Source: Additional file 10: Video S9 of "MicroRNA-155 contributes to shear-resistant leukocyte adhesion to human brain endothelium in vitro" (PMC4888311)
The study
The authors raise or lower microRNA-155 in a human brain endothelial cell line (hCMEC/D3), with or without inflammatory cytokines, flow human leukocyte lines (Jurkat T cells or THP-1 monocytes) over the monolayer, and test whether endothelial microRNA-155 affects leukocyte adhesion under shear.

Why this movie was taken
It is the THP-1, unstimulated (no cytokine) condition in which the endothelium was transfected with anti-miR-155, an inhibitor of microRNA-155; a separate movie shows the scrambled control. THP-1 cells are labelled with the dye CMFDA (green, FITC channel); the endothelial monolayer is not labelled. Single panel, 10x objective, field of view 640 × 480 µm. Flow is 0.5 dyn/cm² for 5 min, then 1.5 dyn/cm² for 30 s; recording time 5.5 min, 40 images per min. No clock or scale bar is visible in the first and last frames. Small green arrowheads are drawn on the image; the caption does not explain them.

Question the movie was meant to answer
How do THP-1 cells behave over this endothelium during low flow and after the flow is raised, and how many, if any, stay attached?

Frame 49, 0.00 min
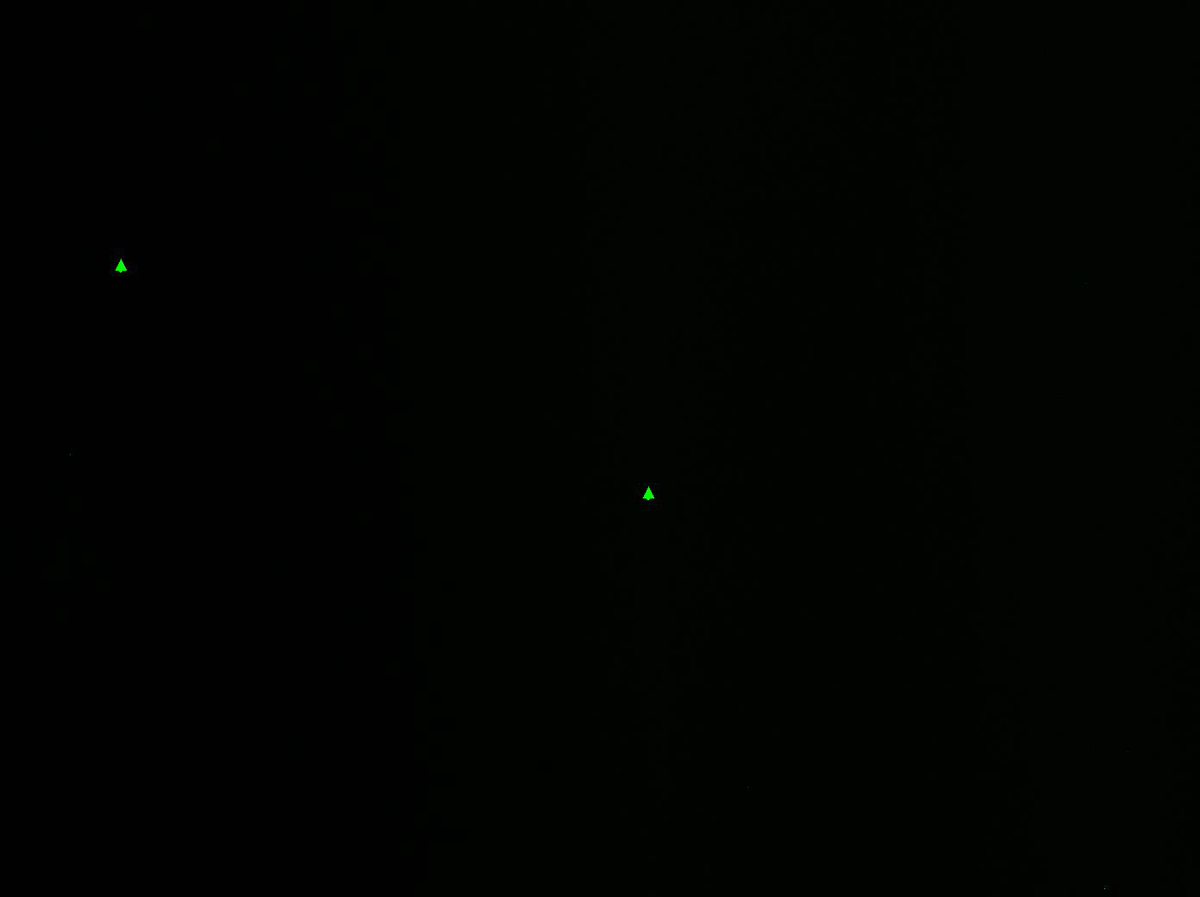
The system is a blood–brain barrier model: a monolayer of human brain endothelial cells (hCMEC/D3) lines a flow chamber, and THP-1 monocytes are perfused across it. The endothelium is unlabelled, so only monocytes that have converted and trapped CMFDA should show. In other vascular systems, monocytes touching endothelium are slowed by selectins or by VLA-4 binding VCAM-1, then arrested when activated integrins bind VCAM-1 and ICAM-1. Without cytokines, brain endothelium normally displays little VCAM-1 and modest ICAM-1, so few captures are likely. Inhibiting microRNA-155, which inflammation raises and which has been linked to leukocyte adhesion, probably lowers adhesiveness further or leaves the low baseline unchanged; this movie needs its scrambled control to tell. The weak flow gives bonds time to form, and the threefold rise in shear then tests whether they hold.

At the start, no monocyte is recognizable on the endothelium: even brightened, the field shows only faint, broad bands along one axis and a few specks too small to be convincing whole cells. The bands are probably the first haze of the labelled suspension reaching this field, with its cells out of focus or moving too fast to resolve. The two arrowheads are annotations, with no clear cell beside either; they may mark sites of later contact. The empty surface says nothing yet about adhesion, and the invisible monolayer cannot be judged for confluence.

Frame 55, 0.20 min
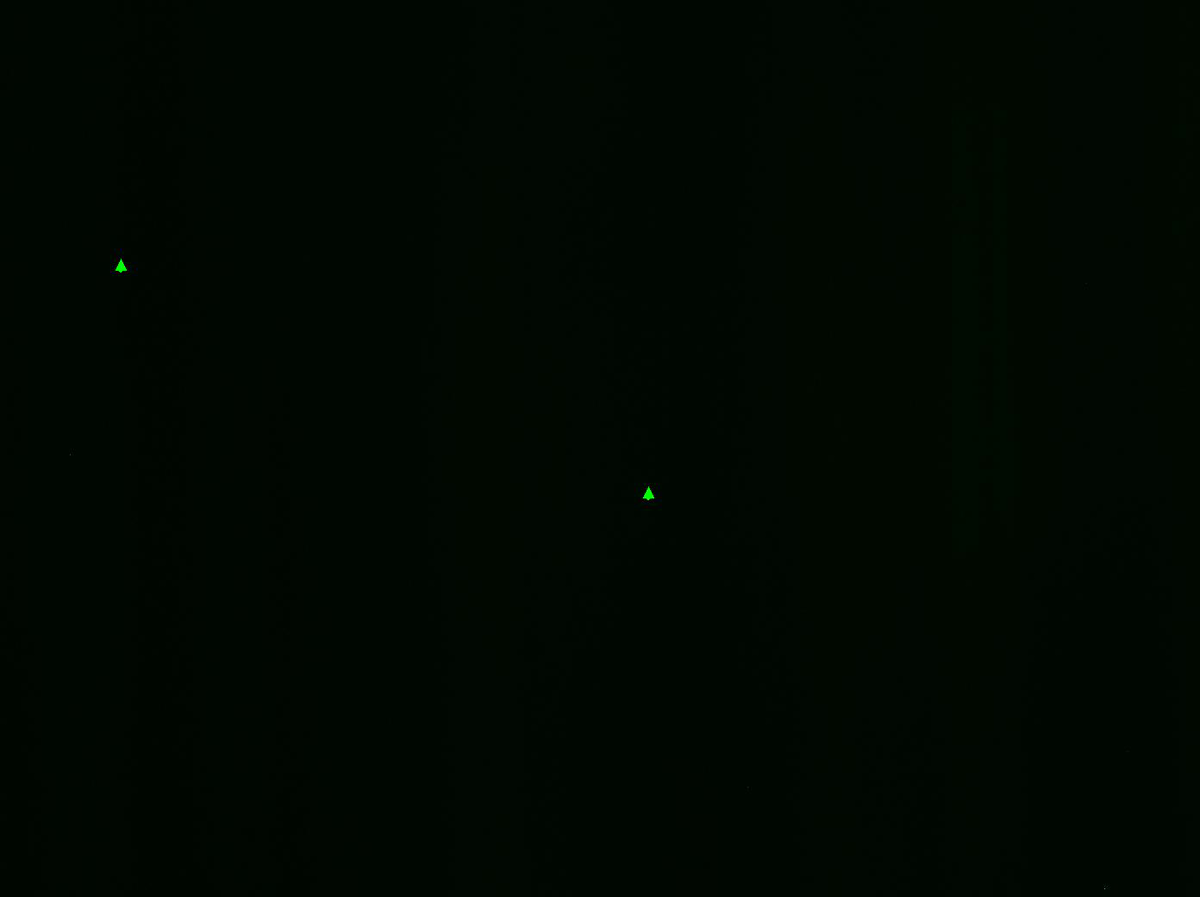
The labelled monocytes are now probably entering the field and sweeping over the brain endothelium without being captured. Long parallel streaks, all on one axis, change place from frame to frame while diffuse signal rises across the field. That fits CMFDA-loaded cells smeared along the flow during each exposure, with the broad, soft bands coming from cells higher in the stream. The sharpest pair of streaks, roughly 10–15 µm wide and over 200 µm long, could be cells passing nearer the surface. Free dye or changing illumination could add to the general rise, and the streaks do not reveal flow direction.

No monocyte has arrested: a bound cell would stay as a compact bright spot, and neither arrowhead marks one. The few tiny fixed specks are unchanged since the start, so they are not newly captured cells. Cells moving this fast are probably not yet forming lasting bonds, as expected for unstimulated endothelium, but 12 seconds is too short to credit the microRNA-155 inhibitor.

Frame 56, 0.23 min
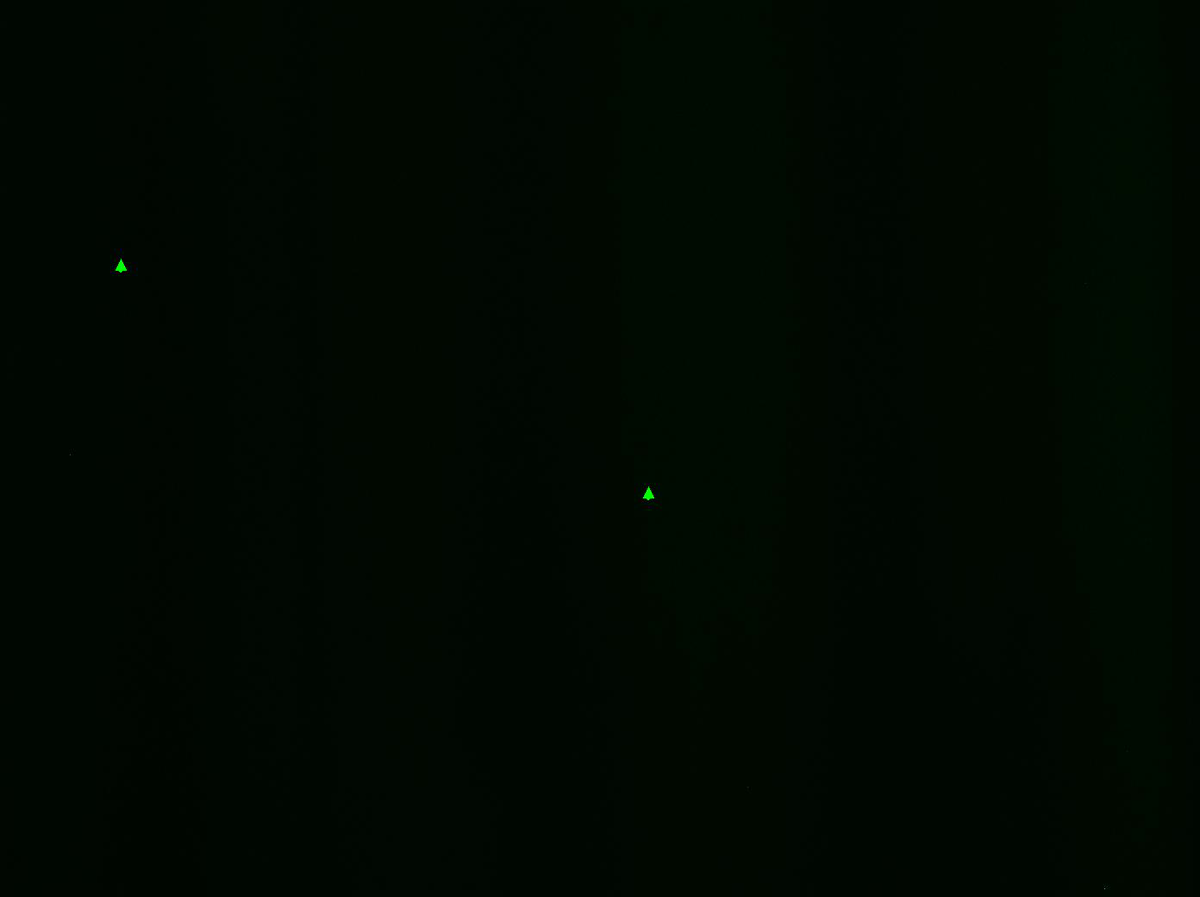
The monocytes still seem to be passing over the brain endothelium without being held. The two sharp streaks seen 1.5–2 s ago are gone, and no compact bright cell remains along their path, so whatever made them was carried on rather than arrested. That speed is plausible for free-flowing cells: at 0.5 dyn/cm², a cell skimming the surface should travel roughly 300–500 µm/s, enough to cross or leave this field between images, whereas a rolling cell would typically still be nearby.

Two broader, fainter bands now lie along the same flow axis, about 60–90 µm wide, several times a monocyte's width. They are probably out-of-focus cells higher in the stream, beyond reach of endothelial adhesion molecules, although such faint signal is coarsened by compression and cannot be counted as cells. Neither arrowhead marks a bound monocyte. Adhesion remains at zero here, too early to attribute to microRNA-155 inhibition.

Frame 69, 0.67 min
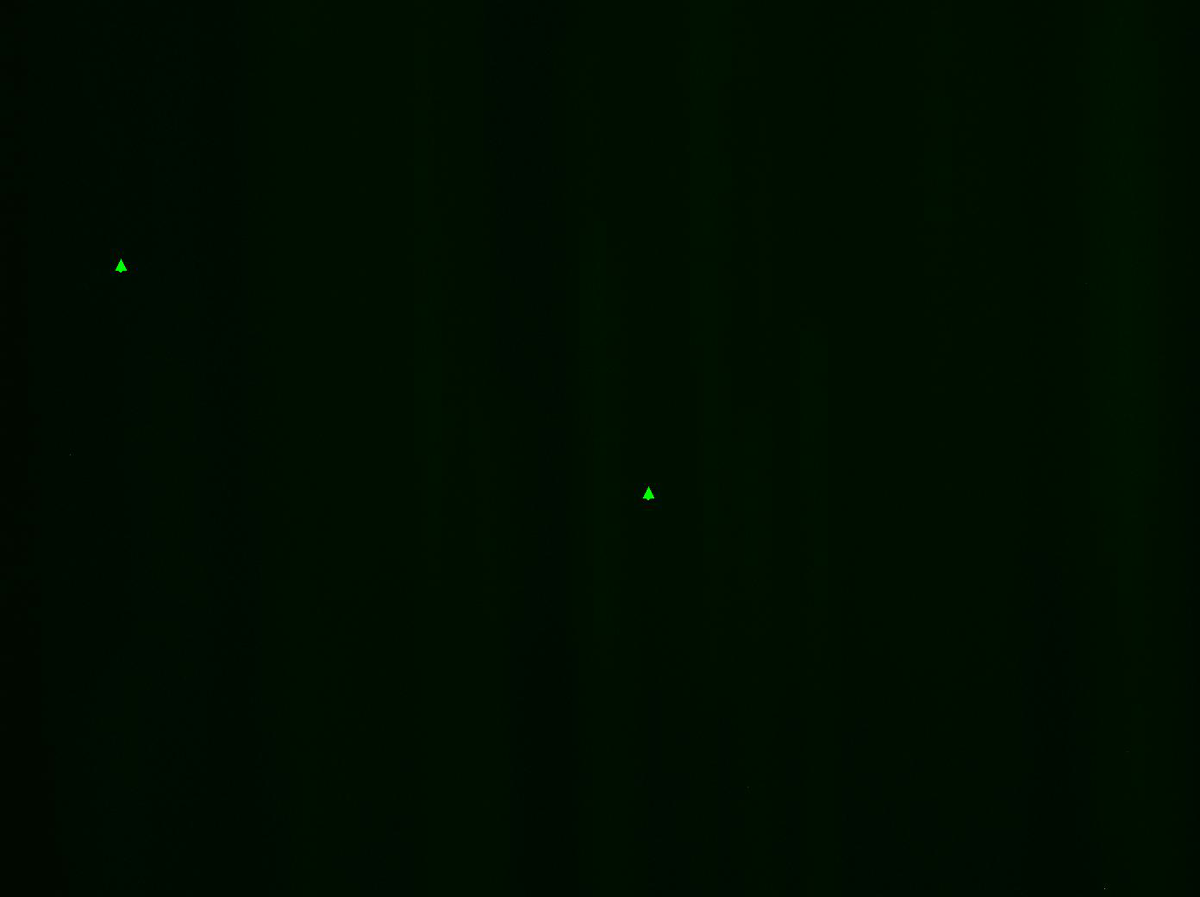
More CMFDA-labelled monocytes are probably being delivered over the brain endothelium, still without any being held. Diffuse signal has built up across most of the field over these 26 seconds, unevenly but beyond the flicker between neighbouring images. Several streaks now lie side by side along the flow axis, where earlier moments showed one or two, or only broad haze. This fits the cell suspension filling the chamber, with out-of-focus cells adding the haze, although leaked dye could contribute.

The streaks are about 13–30 µm wide, and none persists in the same place, so the cells making them pass through within seconds. Nothing compact moves in short steps, as a rolling monocyte would, and no cell has stopped, including at the arrowheads. With more monocytes apparently passing, continued zero capture is slightly stronger evidence of a weakly adhesive surface. Only cells close to the endothelium can test it, however, and their number is unknown, so microRNA-155 inhibition cannot yet be credited.

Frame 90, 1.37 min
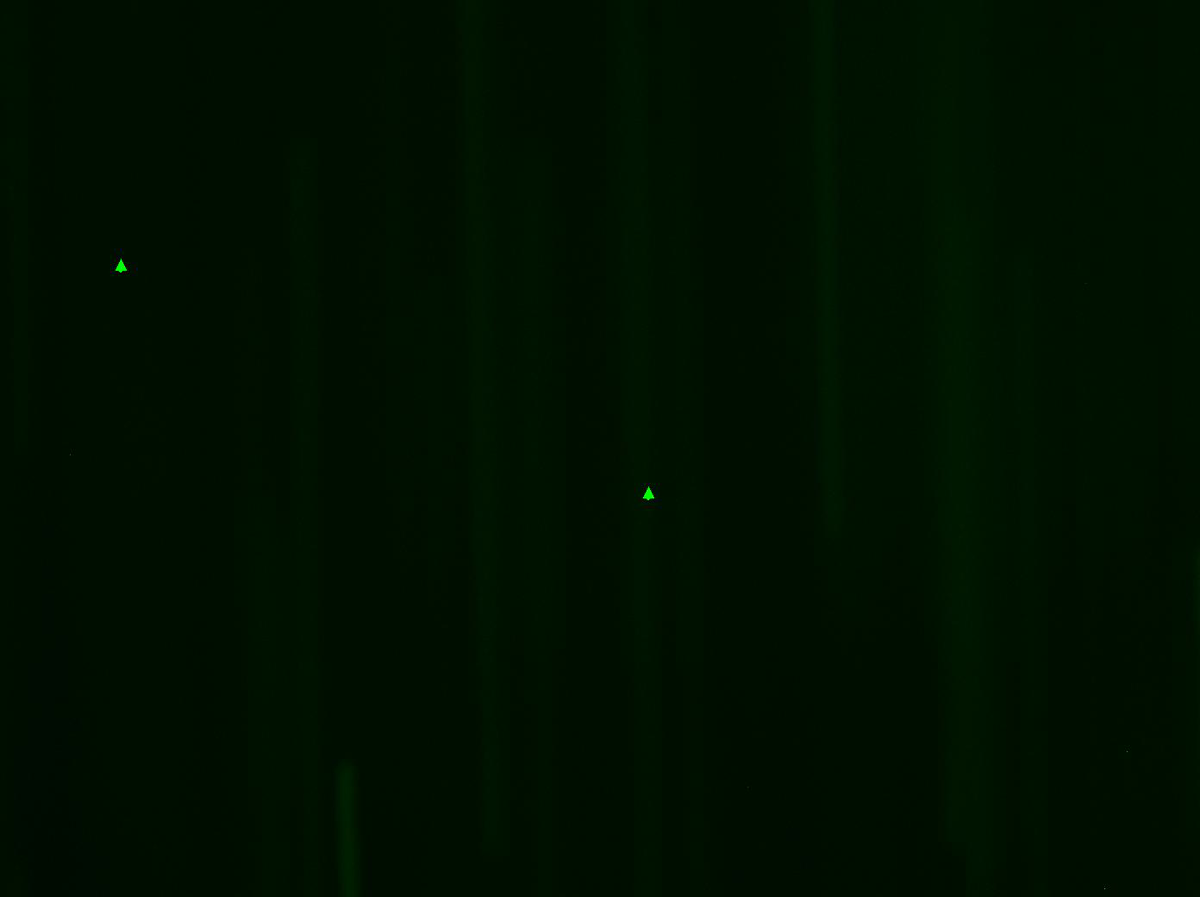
THP-1 monocytes are now passing close over the brain endothelium in greater numbers, and it is still not holding them. Narrow streaks about 10–15 µm wide, roughly one cell across, have become more frequent and better defined. Some have a blunt end inside the field, probably where a cell was when the exposure opened or closed. This strengthens the reading that they are individual cells rather than free dye, and suggests that more are travelling near the focal plane, perhaps because they sediment as they flow. Broader, dimmer bands are probably cells higher up.

The longest streaks exceed 450 µm. With images 1.5 s apart, that means at least about 300 µm/s, close to free flow near the wall and far above typical rolling speeds of a few to tens of µm/s. No streak persists and no compact cell remains, including at the arrowheads. Zero capture now says more about weak adhesiveness, though low adhesion is expected of unstimulated endothelium with or without microRNA-155 inhibition.

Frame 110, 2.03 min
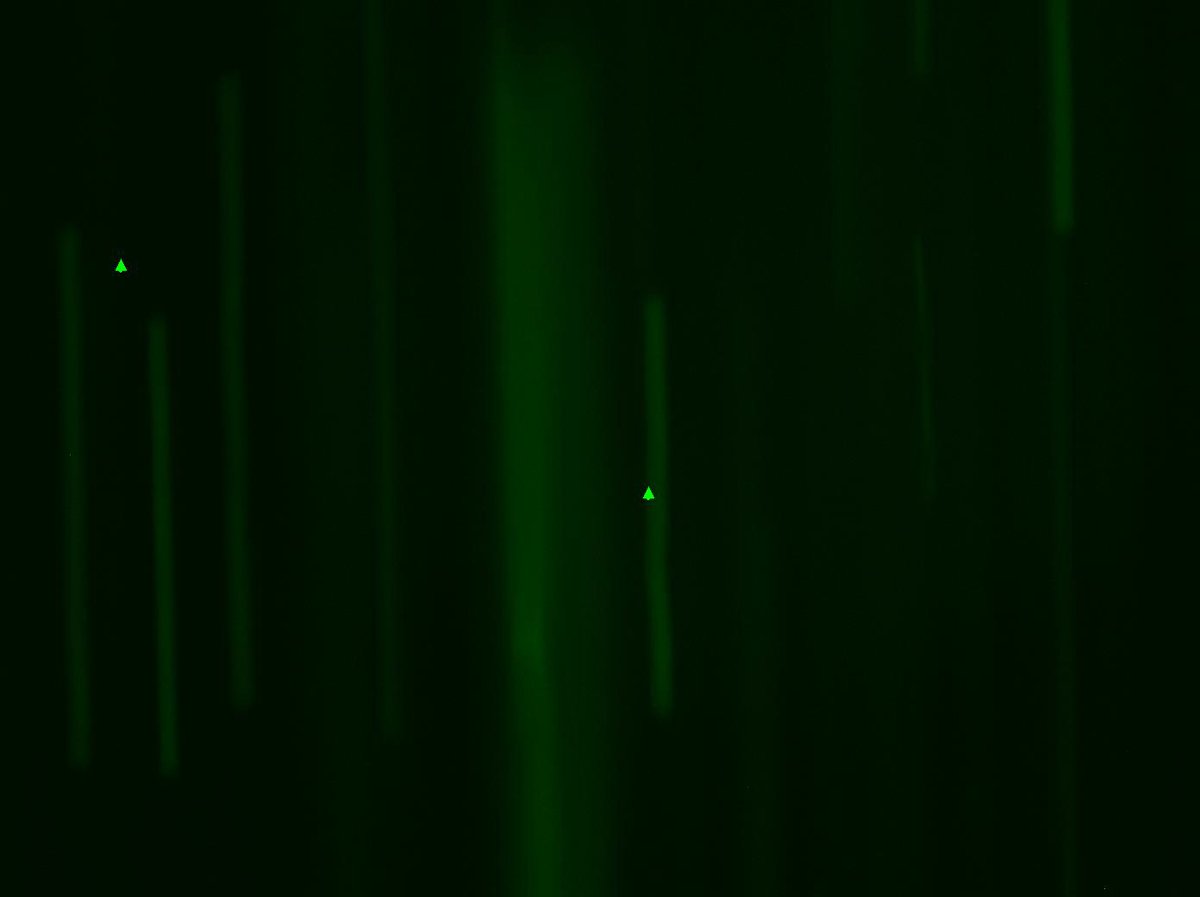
Near-wall delivery of THP-1 monocytes to the brain endothelium is increasing, yet the surface still lets every visible cell go. Several one-cell-wide streaks (about 10–12 µm) now have both ends inside the field, so each records one cell's travel during a single exposure. Most of these complete tracks span about 170–340 µm, shorter than the longest streaks before; if exposure is constant, these cells move more slowly, as expected closest to the wall where shear flow is slowest. Even so, at 1.5 s per image they cover at least about 110–220 µm/s, faster than typical rolling.

Brightness is fairly even along the tracks, so there is no sign of the pauses that brief tethers would produce. Slight bends in a few could reflect uneven endothelial surface or fleeting contact, but that is a guess. The broad bright band is probably an out-of-focus cell cluster higher in the stream. One cell passes right beside the central arrowhead without stopping. Captures remain zero, now despite better surface access, but microRNA-155's role still needs the control.

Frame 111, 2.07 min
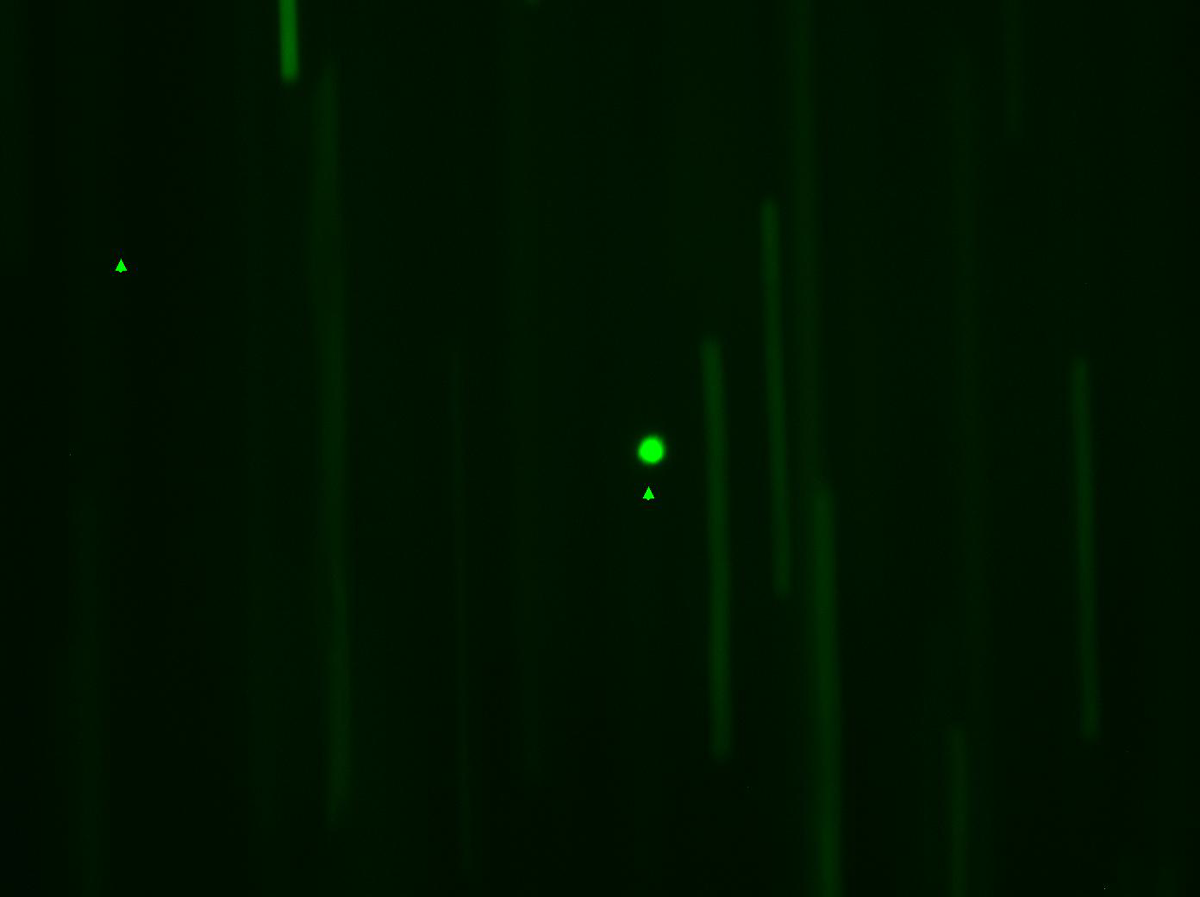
The brain endothelium has now stopped its first THP-1 monocyte. A compact, round cell about 14 µm across sits just beside the central arrowhead, where no bound cell was present about 2 s ago. It is far brighter than the passing cells because its CMFDA signal stays in one place during the exposure instead of being spread over some 200 µm. With no visible trail, it was probably already still for most of this image. No rolling approach is seen, although a short one could fall between images.

Neighbouring monocytes still streak past at similar lengths, so local bonding, not a pause in flow, probably holds this cell. Baseline ICAM-1 or VCAM-1 engaging monocyte integrins is a plausible cause, but the molecules are not visible. The cell is round and unspread, as expected just after contact. One image cannot separate firm arrest from a brief tether. This ends the zero count and supports the arrowhead marking a contact site; the other arrowhead is still empty.

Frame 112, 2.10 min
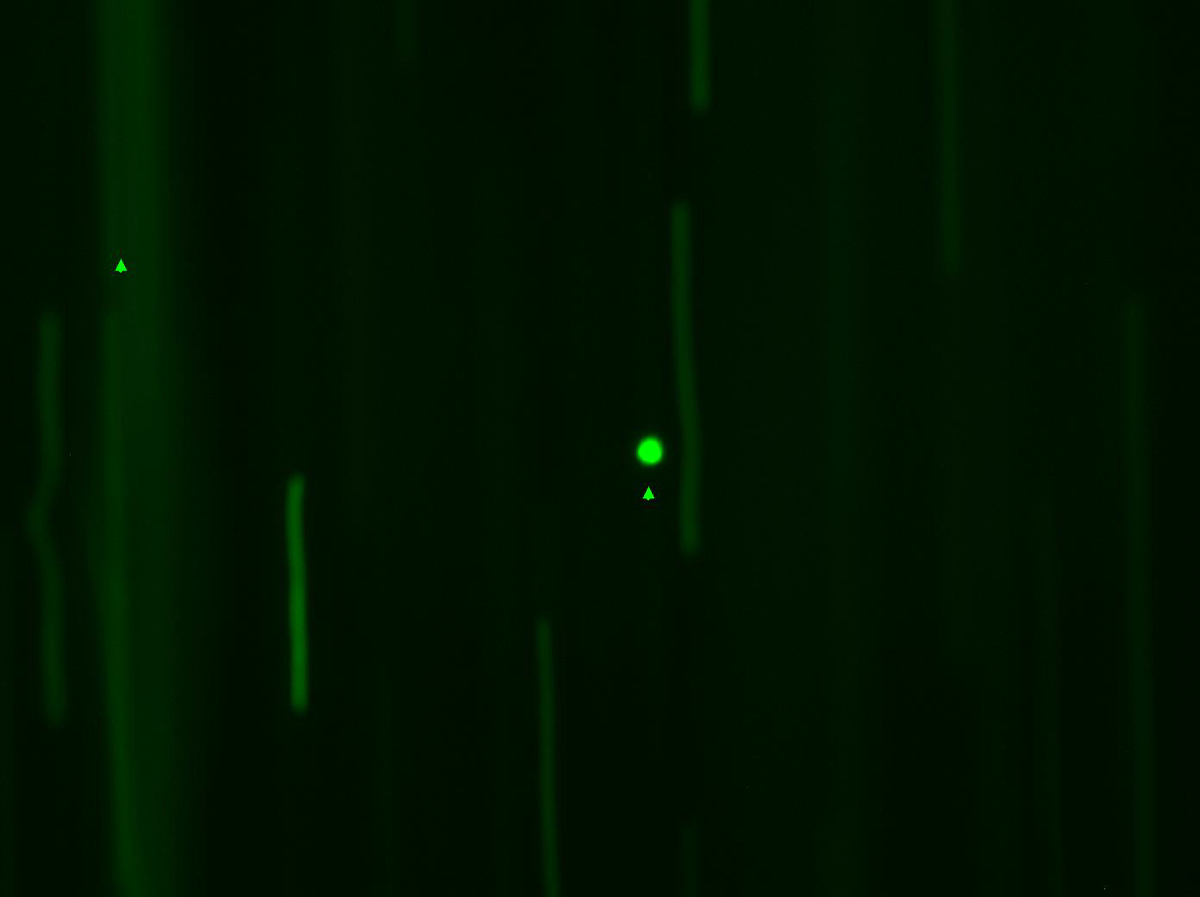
The endothelium is keeping its first THP-1 monocyte. The cell has moved by less than about 1 µm since the last image, so it has withstood 0.5 dyn/cm² for roughly 1.5–2 s. This favors firm arrest over rolling or a fleeting tether, probably through several integrin bonds, although longer tethers remain possible. It is still round, with no sign of spreading or crawling.

Capture remains rare: another monocyte passes within about 20 µm of the bound cell, neither stopping nor dislodging it. One brighter, shorter track (about 125 µm, versus 185–220 µm for two other complete tracks) probably marks a cell moving more slowly near the surface, yet its even brightness shows no clear pause. Another cell swerves sideways by about 8 µm and returns, perhaps deflected by an uneven endothelial surface or an unlabelled obstacle; without brightening at the bend, a sticky contact is not supported. One hold cannot reveal what microRNA-155 inhibition does.

